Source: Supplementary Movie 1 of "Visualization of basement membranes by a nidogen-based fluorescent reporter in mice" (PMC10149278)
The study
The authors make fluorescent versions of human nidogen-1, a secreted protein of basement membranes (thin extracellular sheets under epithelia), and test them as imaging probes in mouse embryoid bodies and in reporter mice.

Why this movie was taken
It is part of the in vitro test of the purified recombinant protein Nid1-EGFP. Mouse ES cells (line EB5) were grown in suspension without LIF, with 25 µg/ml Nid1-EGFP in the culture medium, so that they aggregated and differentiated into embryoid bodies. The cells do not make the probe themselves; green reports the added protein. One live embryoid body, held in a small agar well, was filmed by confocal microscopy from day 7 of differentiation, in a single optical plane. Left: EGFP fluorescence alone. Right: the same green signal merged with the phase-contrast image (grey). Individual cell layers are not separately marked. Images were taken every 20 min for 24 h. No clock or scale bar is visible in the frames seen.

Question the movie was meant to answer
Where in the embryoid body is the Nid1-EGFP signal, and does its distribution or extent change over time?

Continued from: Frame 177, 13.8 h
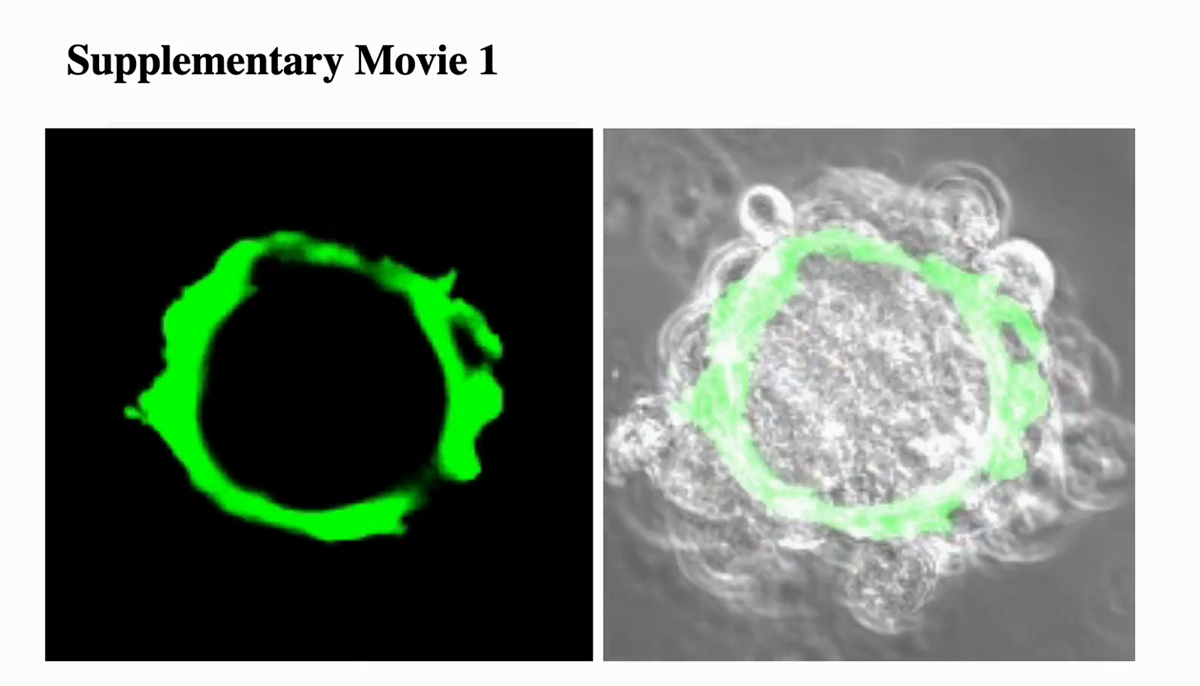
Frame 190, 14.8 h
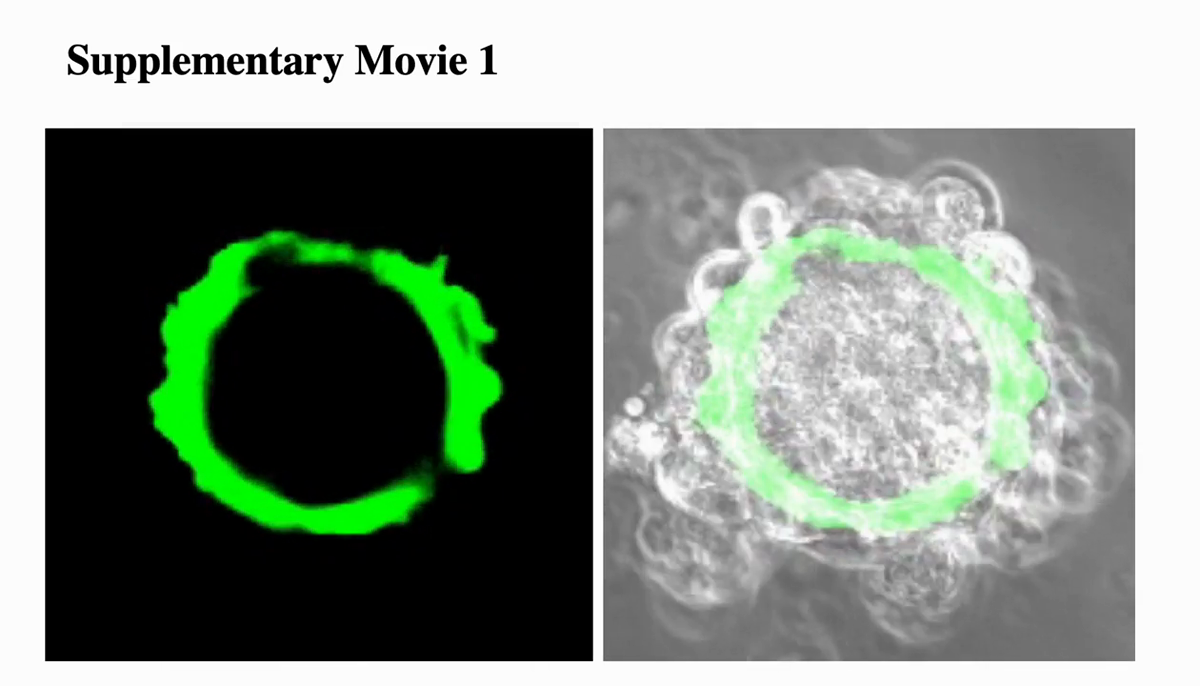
The matrix keeps its near-complete ring while its projections into the outer layer are pulled in or lost from the plane. On the looped flank, the unlabelled space collapses to a slit by 14.3 h as the outer strand swings in against the band, then changes little. The cells it bordered have probably moved out or been squeezed from this plane, letting the two sides of the fold come together. Opposite, the thin filament beside the granular cluster is cut off as a speck by 14.3 h and gone by 14.5 h, leaving a blunt arm. It may have snapped as cells moved, or tilted away.

The break at the crest fills with Nid1-EGFP by 14.3 h and stays joined. The wisp across the last gap persists and its base thickens, but its far end remains faint, so closure is still tentative. Persistence over an hour makes a real thin sheet likely, without showing when it formed.

Outer cells keep remodelling: a large, granular, rounded lobe without label becomes prominent between the bud's ball and the granular cluster. The core remains unlabelled.

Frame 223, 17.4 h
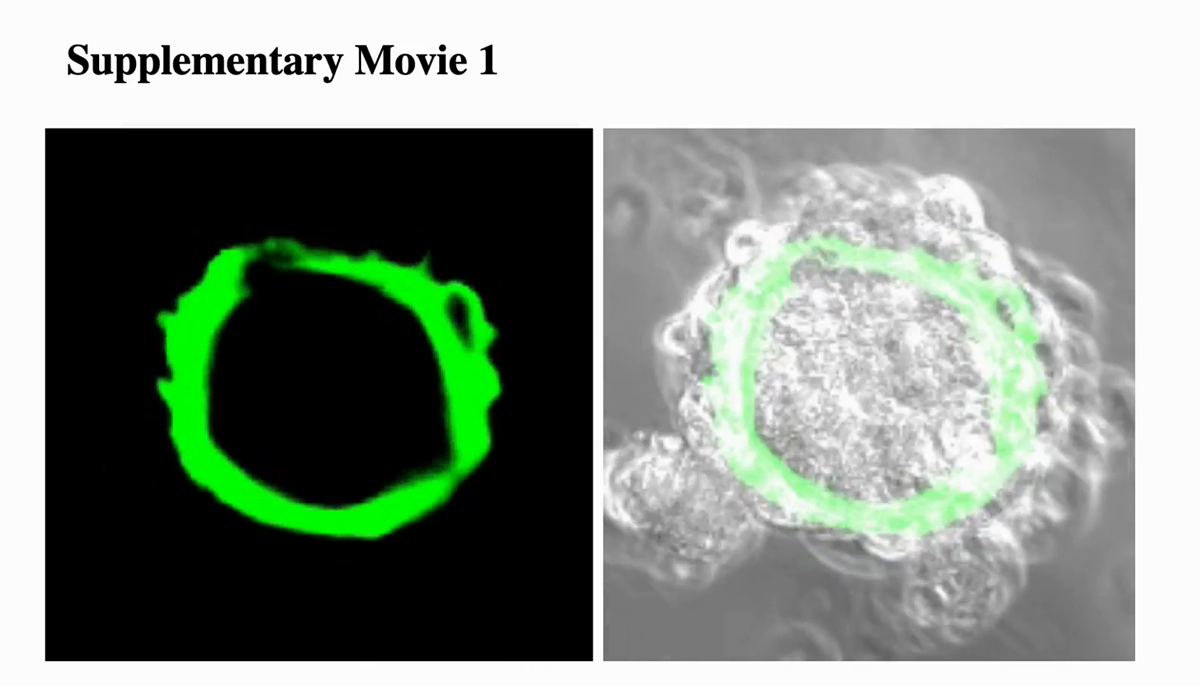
The matrix now joins across its last gap, so Nid1-EGFP encircles the core in this plane. Beside the looped flank, the wisp becomes a faint continuous strand by about 15.8 h, strengthens into a thin bridge by 16.2 h, and thickens until about 17.1 h. The flank's blunt end merges into the curve as this happens, so existing matrix is probably being drawn into line or tilted into focus. The steady filling over about two hours also fits matrix assembly or further probe binding, and this plane cannot exclude either. The sheet meanwhile dims at the crest, near the site of the original gap, so the ring is not strengthening everywhere.

On the flank, the slit reopens from about 16.2 h into an oval, matrix-bordered space. Outer cells probably moved back into the fold, or the fold tilted again; a marked change in phase-contrast detail at about 16.8 h, as the space widens, makes tilt plausible. Opposite, the arm slims and its knobs become small spikes.

Outside, the granular cluster and the neighbouring lobe come together by 17.4 h as one large mass, still unlabelled, as is the core. Continued outer-cell remodelling thus leaves the main deposit at the core boundary.

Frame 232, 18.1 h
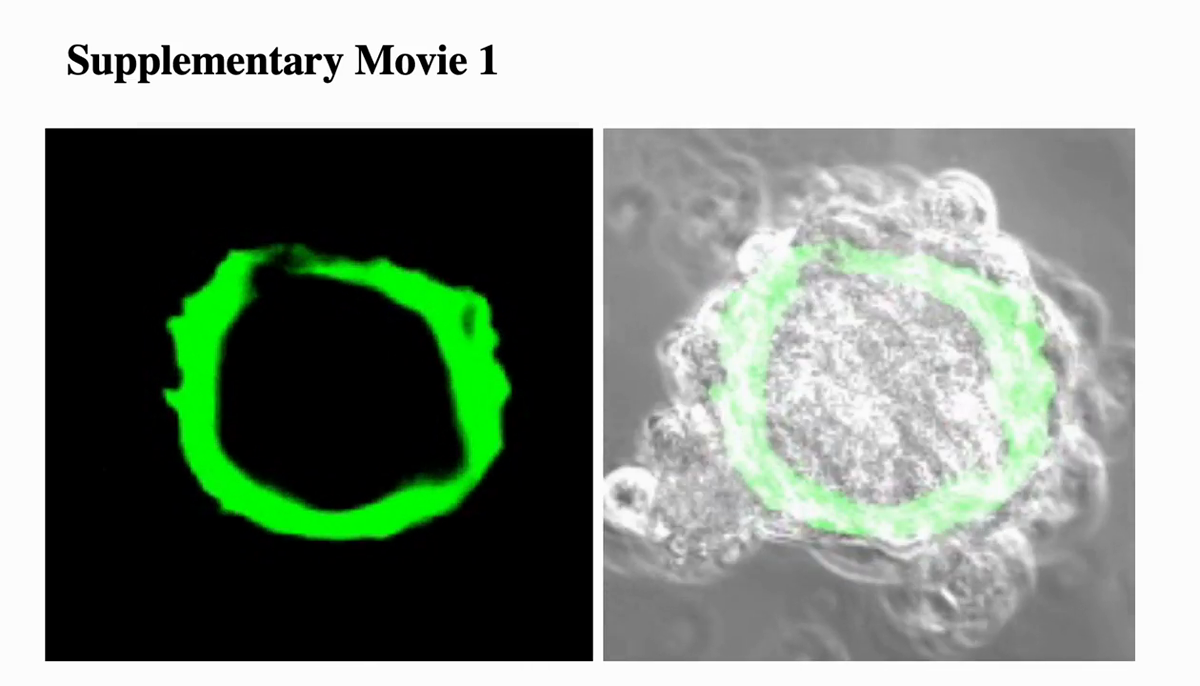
The matrix strengthens its newest join while the fold on the looped flank closes up again. At that join, the constricted Nid1-EGFP bridge first pinches slightly at 17.8 h, then broadens and brightens by 18.1 h, when it runs into the flank as a smooth curve, making the connection more secure. Its inner edge fades gradually toward the core, as a sloping sheet cut obliquely would, so tilt probably contributes, although added matrix or probe binding remains possible. The crest stays the weakest stretch and dims slightly, so the ring is not strengthening everywhere.

On the flank, the oval space shrinks to a small, partly labelled slit as its walls come together. This second collapse fits a flexible fold shifting with the outer cells or tilting through the plane, rather than matrix repeatedly built and removed.

Outside, the large granular mass becomes looser, with small round bodies at its edge by 18.1 h, perhaps blebs or shed cells. The mass and the core remain unlabelled.

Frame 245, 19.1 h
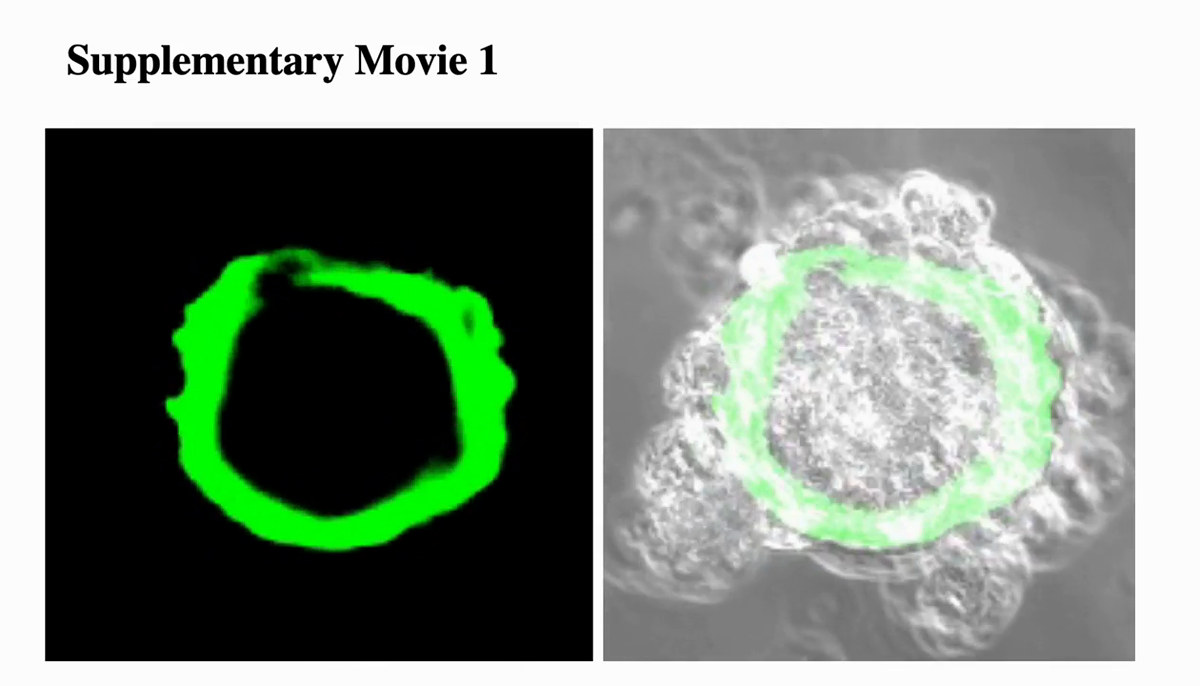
The matrix ring holds its overall form while its newest join gains thickness, so closure beside the looped flank has lasted well beyond a brief pass through focus. There, Nid1-EGFP broadens mainly through 18.8 h and then levels off. Its inner edge still fades gradually toward the core, so added matrix or probe binding cannot be separated from an obliquely cut sheet.

The crest remains the weak point, but its faint outer strand becomes clearer and arches around a small, poorly labelled space by 18.8 h. A sheet bending around one or a few cells could produce this, as on the looped flank, where the slit now stays small.

The outer layer changes more than the matrix. The large granular mass loses the small round body at its edge by 18.4 h, then swells into a fuller lobe, so it is not simply disintegrating. Outside the arch, a rounded body gives way to two by 18.8 h, perhaps blebbing or cell rearrangement; division cannot be established. These outer structures and the core remain unlabelled.

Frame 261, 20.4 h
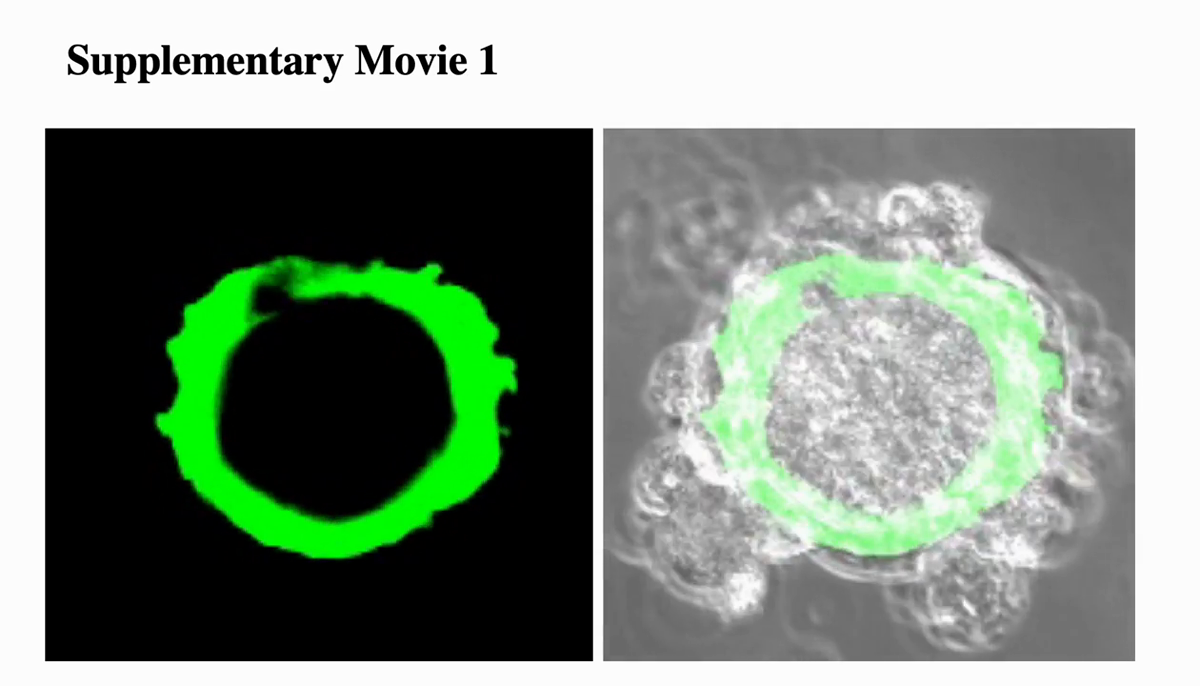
The matrix ring settles into a smoother, rounder sheet around the core. Its angular inner outline rounds mostly by 19.8 h, as the step at the newest join evens out and the Nid1-EGFP band beside the crest thickens. Rising tension or pressure in the core could pull the sheet into line, but the core's phase-contrast texture also changes strongly by 20.4 h, so a tilt may contribute. That join has now stayed closed for hours. On the looped flank, the slit fills almost completely, as if the fold's walls have met.

The crest remains incomplete. Its strand and a thin new spur, visible by 20.4 h, partly enclose an unlabelled pocket facing the core. A round, cell-like body sits in that pocket in phase contrast by 19.8 h, so the matrix is probably bending around a cell. Small spikes project into the outer layer and one speck lies just beyond, suggesting short matrix extensions between outer cells.

The large granular mass resolves into a rounded lobe with a bright, granular tip, perhaps blebbing or shedding cells. It and the core remain unlabelled.

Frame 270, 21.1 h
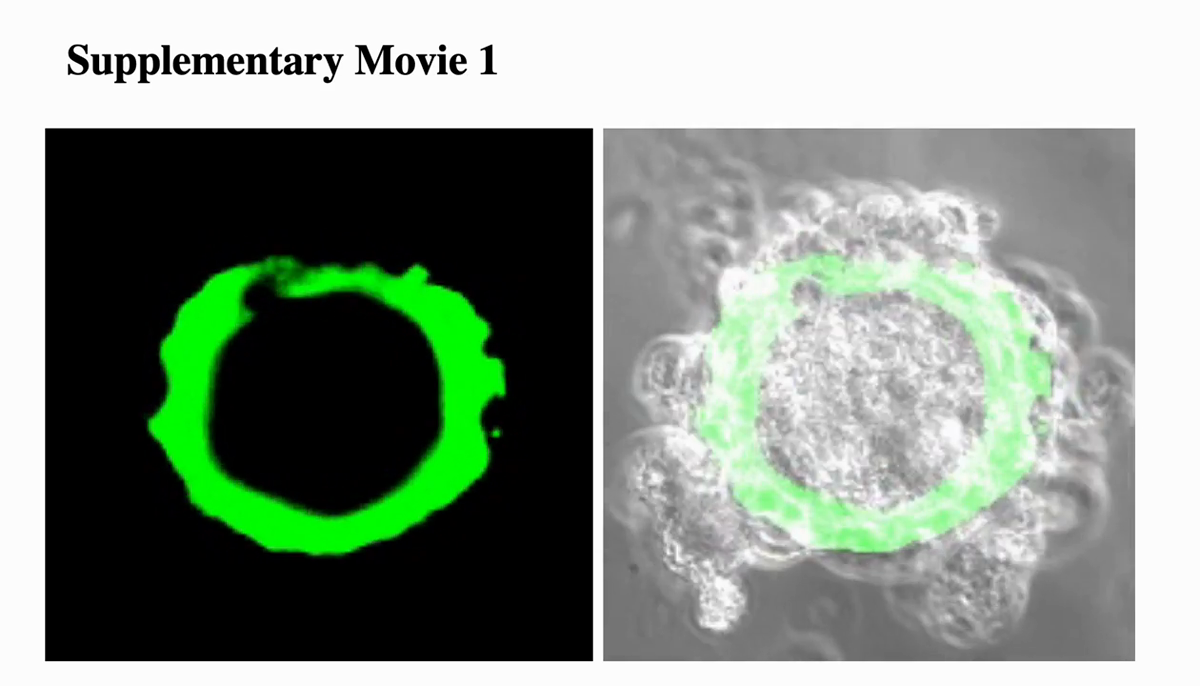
The matrix ring stays closed around most of the core, but its weak crest loosens again. The thin spur that partly walled off the pocket there shortens through 20.7 h to a stub by 21.1 h, leaving the pocket open to the core. The neighbouring Nid1-EGFP band also narrows, and the outer strand stays mottled. A cell pressing into the sheet could reshape it this way, but changing phase-contrast detail in the core and outer layer makes a tilt equally plausible, so this is not evidence of breakdown. The newest join remains thick.

Along the spiky outer edge, the isolated speck brightens at 20.7 h, then shrinks as the notch beside it widens. On the opposite side, a knob broadens into a wedge. Both fit matrix extensions deforming between shifting outer cells.

The rounded lobe's granular tip becomes a distinct ball on a narrow neck, perhaps being shed. It and the core remain unlabelled.

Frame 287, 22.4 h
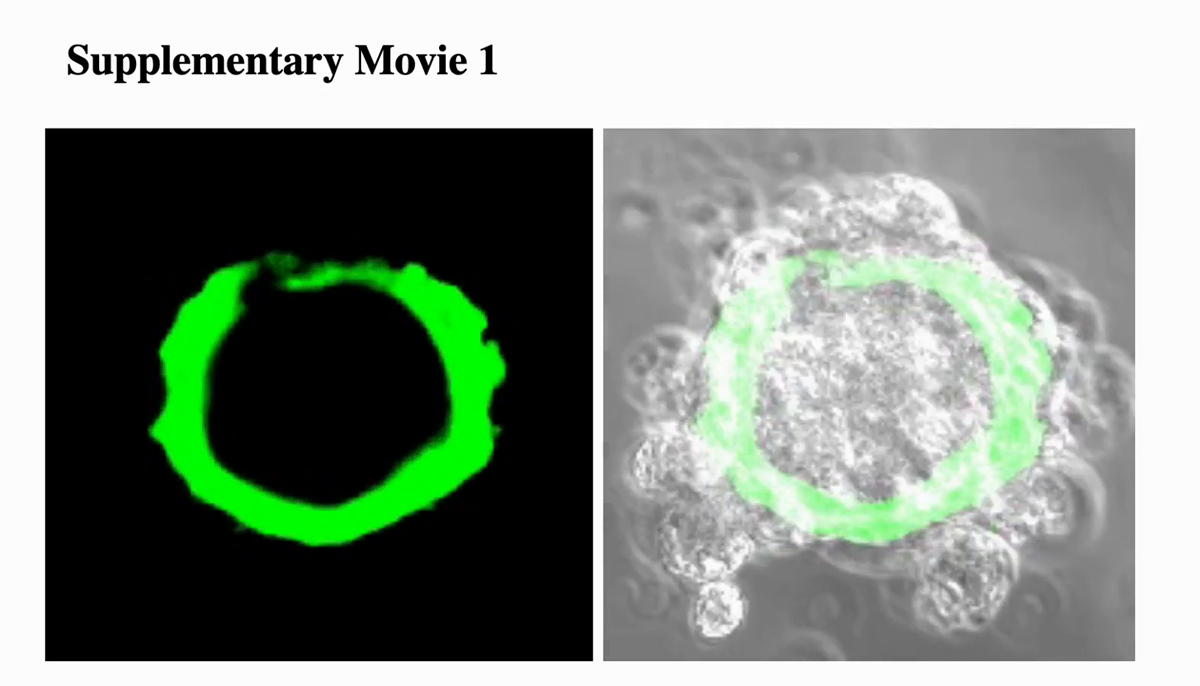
The matrix ring stays closed on both flanks and through its newest join, but its crest weakens further. The Nid1-EGFP strand there changes little until 21.8 h, then dims and thins. By 22.4 h only a faint mottled trace links it to the neighbouring arm, and the pocket beneath opens wider to the core. The bright flanks persist, arguing against general probe loss. The sheet may be stretched by shifting cells or tilting out of the plane; local breakdown is possible but not shown.

Along the spiky flank, the isolated speck touches the band by 21.6 h and becomes a small spur, so it was probably the tip of a matrix extension between outer cells. The core's outline becomes angular again near the newest join, which weakens my earlier suggestion of rising tension or pressure rounding the sheet.

Outer cells gather into more compact, rounded lobes, including one outside the newest join and, from 22.2 h, a fuller one above the crest. They and the core remain unlabelled.

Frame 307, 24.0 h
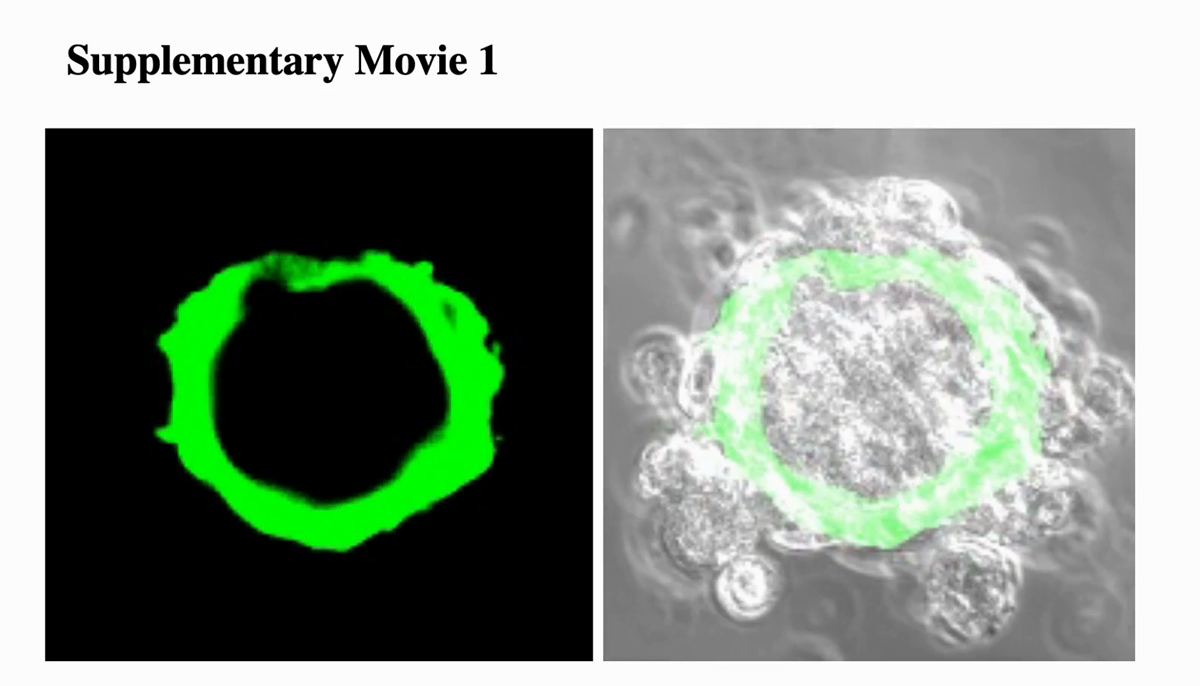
The matrix regains some of its weak crest, so the fading there was not lasting loss or proven breakdown. From about 22.7 h the Nid1-EGFP strand thickens from the spiky flank, and by 24.0 h its faint trace has widened into a brighter, mottled patch joining both arms. The pocket beneath stays open to the core. Fresh probe binding is possible, but existing sheet returning to focus is simpler, because a small slit also reopens within the spiky flank from 23.8 h, as folds have done before. The newest join stays closed and bulges inward with a soft edge, consistent with an obliquely cut sheet.

Opposite, a wedge narrows into a thin spur, probably matrix drawn out between shifting outer cells, while the stalked ball becomes smooth and round, still unlabelled.

Across the day, Nid1-EGFP changes from an arch and patch to a nearly continuous ring, never labelling the core. Its labelled area in this plane first shrinks by about 40% to 3.8 h and ends at about twice the starting value. Its retention is therefore stable and local, but one plane cannot separate growth from tilt.

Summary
Primitive endoderm on embryoid bodies is known to secrete laminin and collagen IV, which form a basement membrane that nidogen-1 helps link. This body already retains added Nid1-EGFP at the boundary between core and outer cells at 0 h, as an arch and a separate patch. The labelled area first shrinks by about 40% to 3.8 h, as a matrix fold on one flank fades and a gap opens at the crest. Both then recover, the crest gap filling by about 8.5 h. The patch lengthens, joins one arm by 12.5 h, and is faintly linked to the looped flank by 13.8 h. That link is firm by about 17.4 h and lasts to 24 h, when the labelled area is about twice its starting value and the band about 1.5 times as wide. The crest weakens again at two sites and partly recovers. Outer cells keep remodelling into unlabelled lobes and balls, probably bending matrix between them. Growth by assembly or probe binding is plausible, but the repeated loss and return of the same structures suggest that tilt or focus drift contributes.

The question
The movie answers this partly. Location is clear: in every frame, Nid1-EGFP lies mainly at the core's edge, with short projections into the outer layer and no detectable core label. This fits a sub-endodermal basement membrane, but no layer or matrix marker confirms it, and limited probe access could also keep the core dark. Extent in this plane dips early, then clearly increases, from an arch and patch (0 h), through a longer patch (8.5 h) and near-complete ring (13.8 h), to a broader ring with a weak crest (19.1 and 24.0 h). Both large gaps narrow over hours, as gradual growth or a slow drift would give. Whether matrix grew is unresolved: phase-contrast detail shifts throughout, and saturated display hides intensity changes and may exaggerate width.

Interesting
1. The band looks far thicker than an ordinary basement membrane, especially at 19.1 and 24.0 h. It might resemble Reichert's membrane, the thick matrix made by parietal endoderm together with trophectoderm (PMC2773778). Confidence is low, because oblique cutting and saturation broaden it. Unsaturated z-stacks, electron microscopy, and laminin, collagen IV and parietal-endoderm staining would test this.

2. The crest weakens repeatedly while neighbouring matrix remains bright. One site opens at 3.2 h, fills by 8.9 h and weakens again from about 13 h; a second, nearer the looped flank, almost breaks at 12.5 h and refills by about 14.2 h. Either could be thin or locally remodelled matrix, as known in the mouse embryo, where proteases perforate basement membrane (PMC13326535). Recurrence is clear; the cause is uncertain. Volume imaging with and without protease inhibitors, plus photobleaching to measure probe exchange, could separate turnover from tilt.

3. A fold beside one flank repeatedly opens and closes around a cell-sized space (13.8 h open, 19.1 h nearly closed), and a round, cell-like body sits in a pocket of the crest at 19.8 h. Cells may be deforming flexible matrix. Confidence is moderate for a fold, low for the force. Membrane-labelled cells in 3D, with myosin inhibition, would test it.

